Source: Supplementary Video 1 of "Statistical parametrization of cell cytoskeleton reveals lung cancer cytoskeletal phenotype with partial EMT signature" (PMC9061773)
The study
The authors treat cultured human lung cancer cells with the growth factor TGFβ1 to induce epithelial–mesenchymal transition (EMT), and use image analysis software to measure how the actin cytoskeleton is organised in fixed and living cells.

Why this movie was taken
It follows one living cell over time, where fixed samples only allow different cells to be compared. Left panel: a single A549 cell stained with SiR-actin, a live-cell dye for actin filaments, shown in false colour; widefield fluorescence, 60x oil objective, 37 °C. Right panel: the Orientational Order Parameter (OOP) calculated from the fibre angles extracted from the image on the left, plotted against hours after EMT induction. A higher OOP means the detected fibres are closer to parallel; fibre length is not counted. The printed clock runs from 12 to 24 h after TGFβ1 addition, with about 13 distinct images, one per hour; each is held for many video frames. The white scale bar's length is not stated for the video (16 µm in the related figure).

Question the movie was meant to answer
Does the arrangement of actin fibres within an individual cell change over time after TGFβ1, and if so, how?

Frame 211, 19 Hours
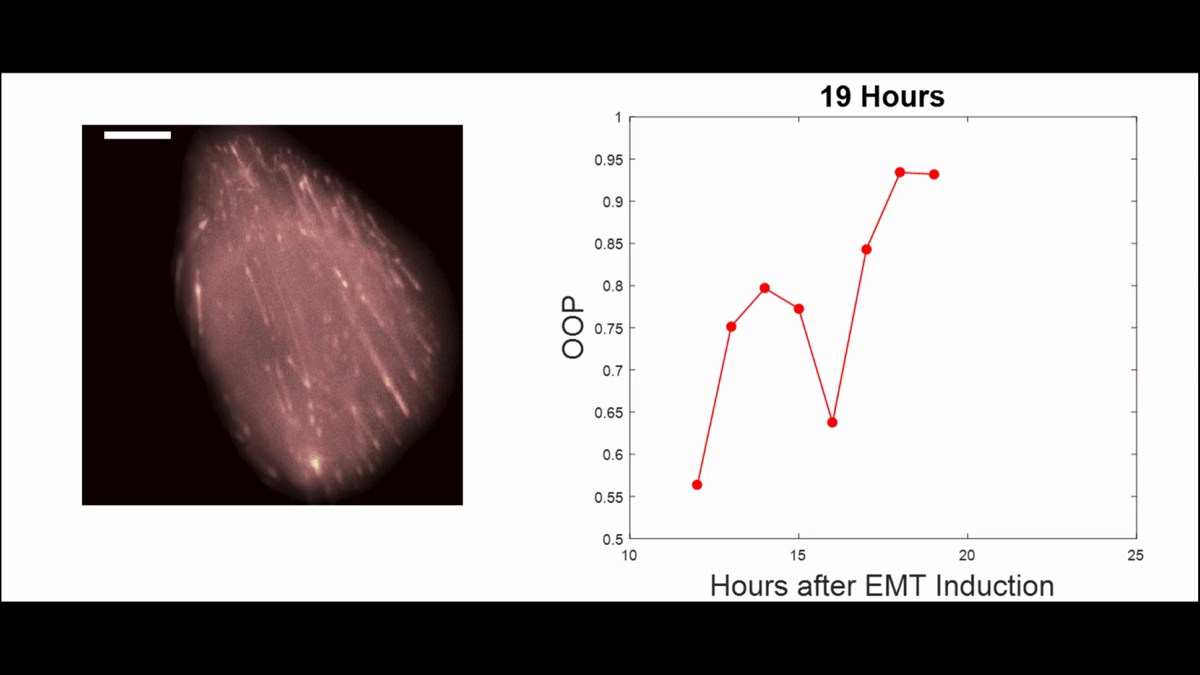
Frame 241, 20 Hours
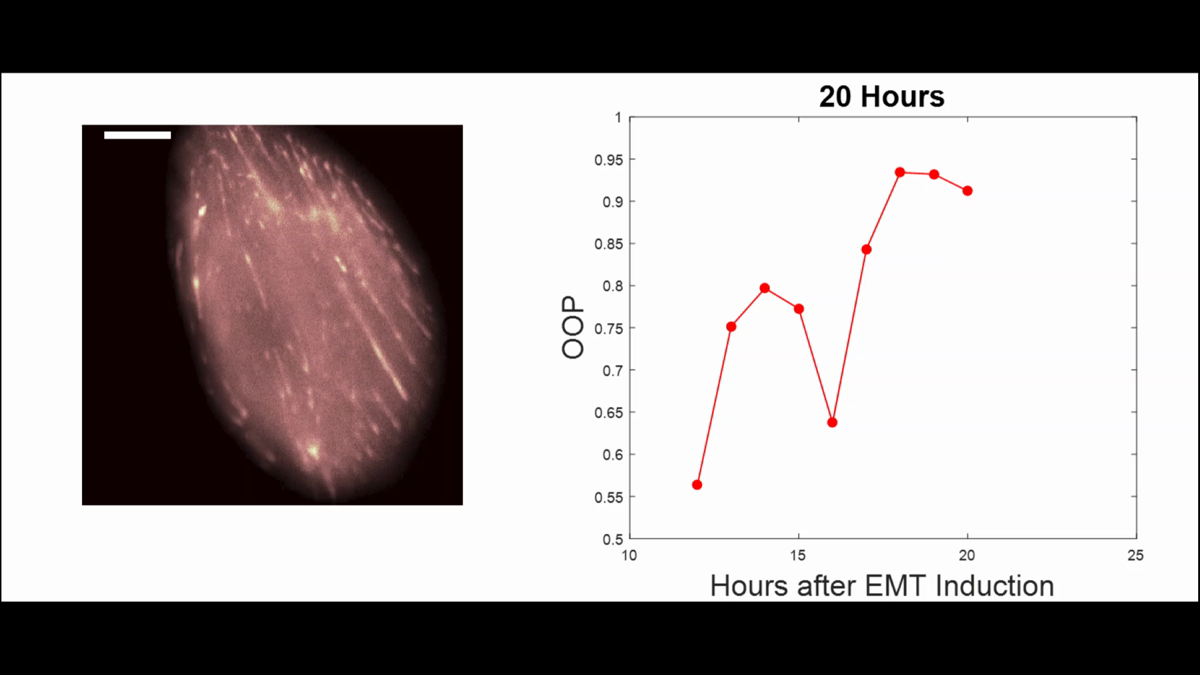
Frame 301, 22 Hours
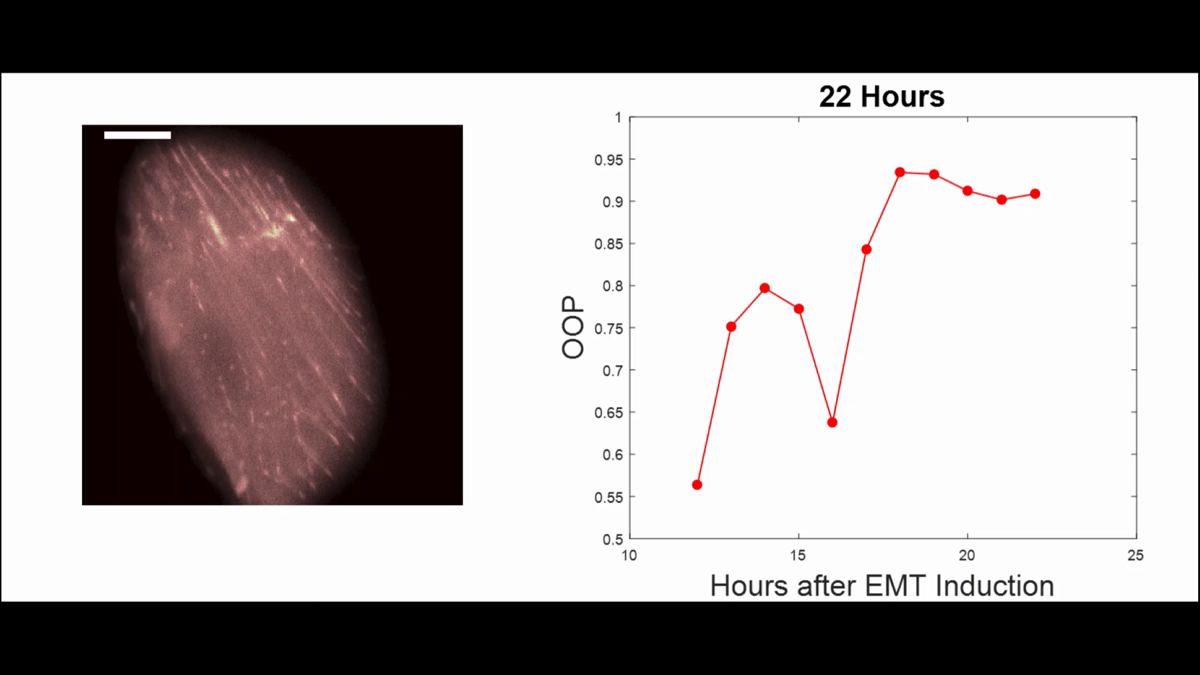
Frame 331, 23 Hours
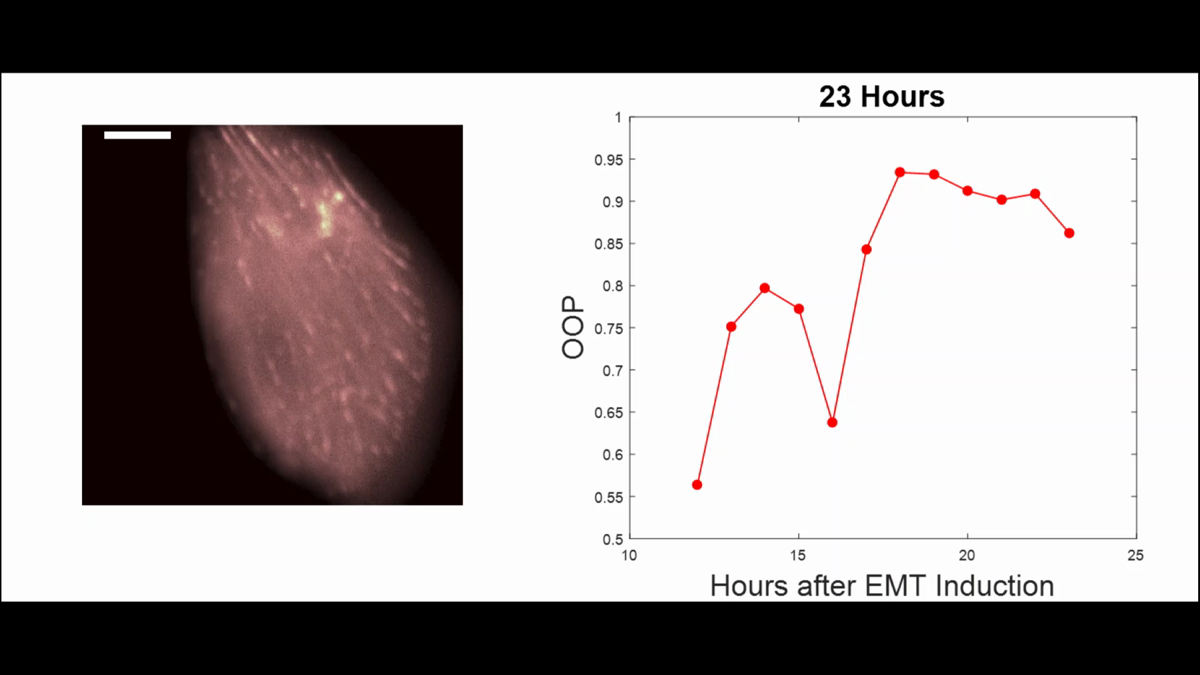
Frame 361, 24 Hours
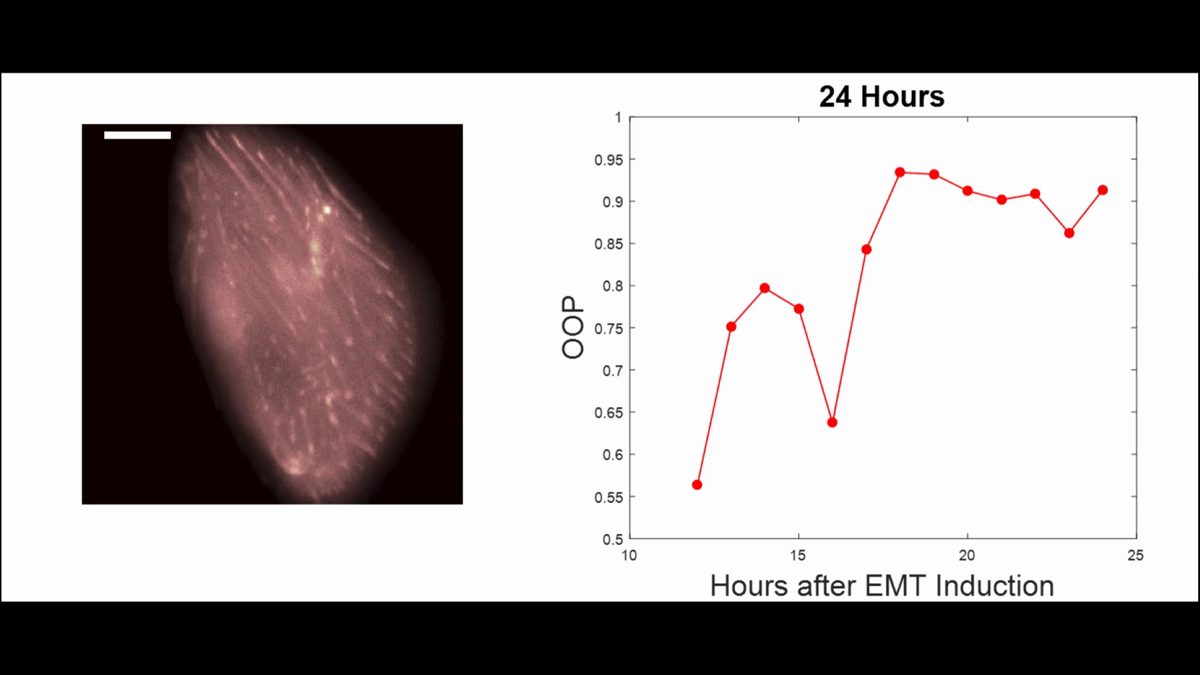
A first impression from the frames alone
A dense node becomes an off-axis beaded bar inside a highly aligned array. Seen: a loose band at 20 h concentrates into patches at 21-22 h. The flank patch stretches into a steep bar by 23 h and a longer, dimmer row of dots by 24 h, at an angle to the surrounding fibres, while OOP stays at 0.86-0.91. Inference: candidates include a contractile mesh being pulled apart, a row of actin nodes maturing toward a bundle, dorsal ruffles or folds, and actin around endosomes or another organelle. The background explains none of these. The alignment measure is almost blind to it.

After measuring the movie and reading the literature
Actin patch becomes a dotted, tilted bar
In one lung cancer cell whose actin cables had already lined up, a dense actin patch appears to become a tilted row of dots within about three hours, perhaps a leftover of the older actin network, but the cause was not tested.

By 20 h after TGFb1 this A549 cell has nearly parallel actin fibres, yet a loose band of actin lies across its broad end. I asked whether a dense node in that band really becomes a tilted, beaded bar. The evidence is one late event in one cell, with the bar in two of five hourly images.

The change is visible and measurable. The band at 20 h becomes a node about 5 um wide at 21-22 h, a 10 x 4 um bar at 23 h and an 11.5 x 2.6 um row with three maxima at 24 h. It lies 24-30 degrees off the neighbouring fibres. Long off-axis objects are common at 12-17 h, but from 18 h on only this bar and one edge streak qualify. Focus worsens at 23 h, but blurring the 22 h image does not produce the bar. Two cautions remain: the 21 h node already has a steep spur, so rotation is not shown, and identity across hourly jumps is inferred.

The cause is untested. A remodelled junction between a transverse arc and dorsal stress fibres remains the likeliest account, at about 45%. In its favour, J-shaped fibres meet a band here at 15-17 h and an arc lies at the site at 19 h. In U2OS cells arcs are beaded and often fuse from such junctions (PMC4714978). Against it, the line joining the node to the left patch is no stronger than chance at 20-24 h (7-25% of placements match it), and there is no second marker or height. Cortical patch bundling, a dorsal fold and vesicle or invadosome dots stay open. An earlier node at 12 h beads and fades by 14 h without forming a bar, so node-to-bar is one of two nodes.

The first reader's claim that alignment scoring is almost blind needs narrowing. With an intensity-weighted measure, removing the node raises order by 0.09 at 23 h, more than any of 120 random discs. The published OOP counts segments equally, so one segment among about 290 (Fig 4e) should barely matter; yet OOP does dip at 23 h, when focus is also worse. The authors' extraction was not rerun.

The paper does not describe the node. It uses the video for rising OOP, and the figures of live and aligned cells, the pipeline and the schematic do not show it. Its arc-to-ventral-fibre model covers the preferred cause. What is left as new is one late example after alignment: real, unreported and modest.

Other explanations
1. Cortical actomyosin patch bundling into a stress fibre de novo, about 18%. For: a published case of a fibre ending on a patch (PMC7877910); the arc link fails at 20-24 h. Against: those form mainly at the ventral cortex under the nucleus; this one may lie higher. 
2. Dorsal ruffle, fold or cell-body edge in projection, about 14%. For: not blurred with the basal dots; a hazy mound lies by its foot at 24 h. Against: discrete beads, fibre links. 
3. Vesicle actin or invadosome-type dots, about 9%. For: dots about 1.5-3 um wide. Against: condenses from a band; no marker or degradation assay. A549 invadopodia known to me only from search hits. 
4. Different structures joined by eye across hourly frames, or focus change, about 8%. For: large jumps, low match scores, the pre-existing spur at 21 h, focus shift at 23 h. Against: flank dot and left patch keep similar relative places; blur control negative. 
5. SiR-actin aggregate or debris, about 6%. For: 100 nM dye in long live imaging. Against: branches, changes shape, joins fibres. 
6. Arp2/3-driven actin stars or asters: low, not given a number. Shape is similar, but the reported Arp2/3 dwell at asters is about 20 s (PMC5316839); structure lifetime itself was not compared.

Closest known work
Nearest opened: PMC4714978 (passages). Live U2OS; arcs and dorsal fibres form a spider-net, often fuse from their junctions, keep beaded periodicity and give ventral fibres. Same: beaded actin, junctions, conversion. Different: U2OS, no TGFb1, tagged proteins; no condensed node turning into an off-axis bar in an already aligned cell in the passages read.
PMC7877910 (passages): myosin pulses and cortical patches build stress fibres with irregular intermediates. Different: ventral cortex, mainly under the nucleus.
PMC3718327 (passages): review defining dorsal fibres, arcs and ventral fibres.
PMC5316839 (passages): actin stars and asters in HeLa, Arp2/3-driven; similar shape, different setting.
Abstract openings only: PMC5708734 (sub-micron cortical nodes), PMC10821601 (TGFb-treated A549, Snail, Rho and stress fibres).
Left as new: a single late example, in one TGFb1-treated A549 cell, of a dense node followed by a tilted beaded bar after alignment.

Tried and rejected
Arc continuity into the node: supported only at 19 h, not at 20-24 h, so the main explanation was lowered. 
'Order measure is almost blind': not upheld in general; an intensity-weighted measure sees the node strongly at 23 h. The published count-based OOP was not rerun. 
True rotation: dropped, a steep spur exists at 21 h. 
Defocus as the cause of the bar: not supported by the blur control. 
Registered tracking: not claimed, poor match scores. 
Wide-circle axis estimates included the flank dot and fibres, so segment axes were used. 
Dimming as actin loss: not used; display scaling unknown, total intensity varies erratically between times in the paper. 
First crop of the panel was misplaced; redone.

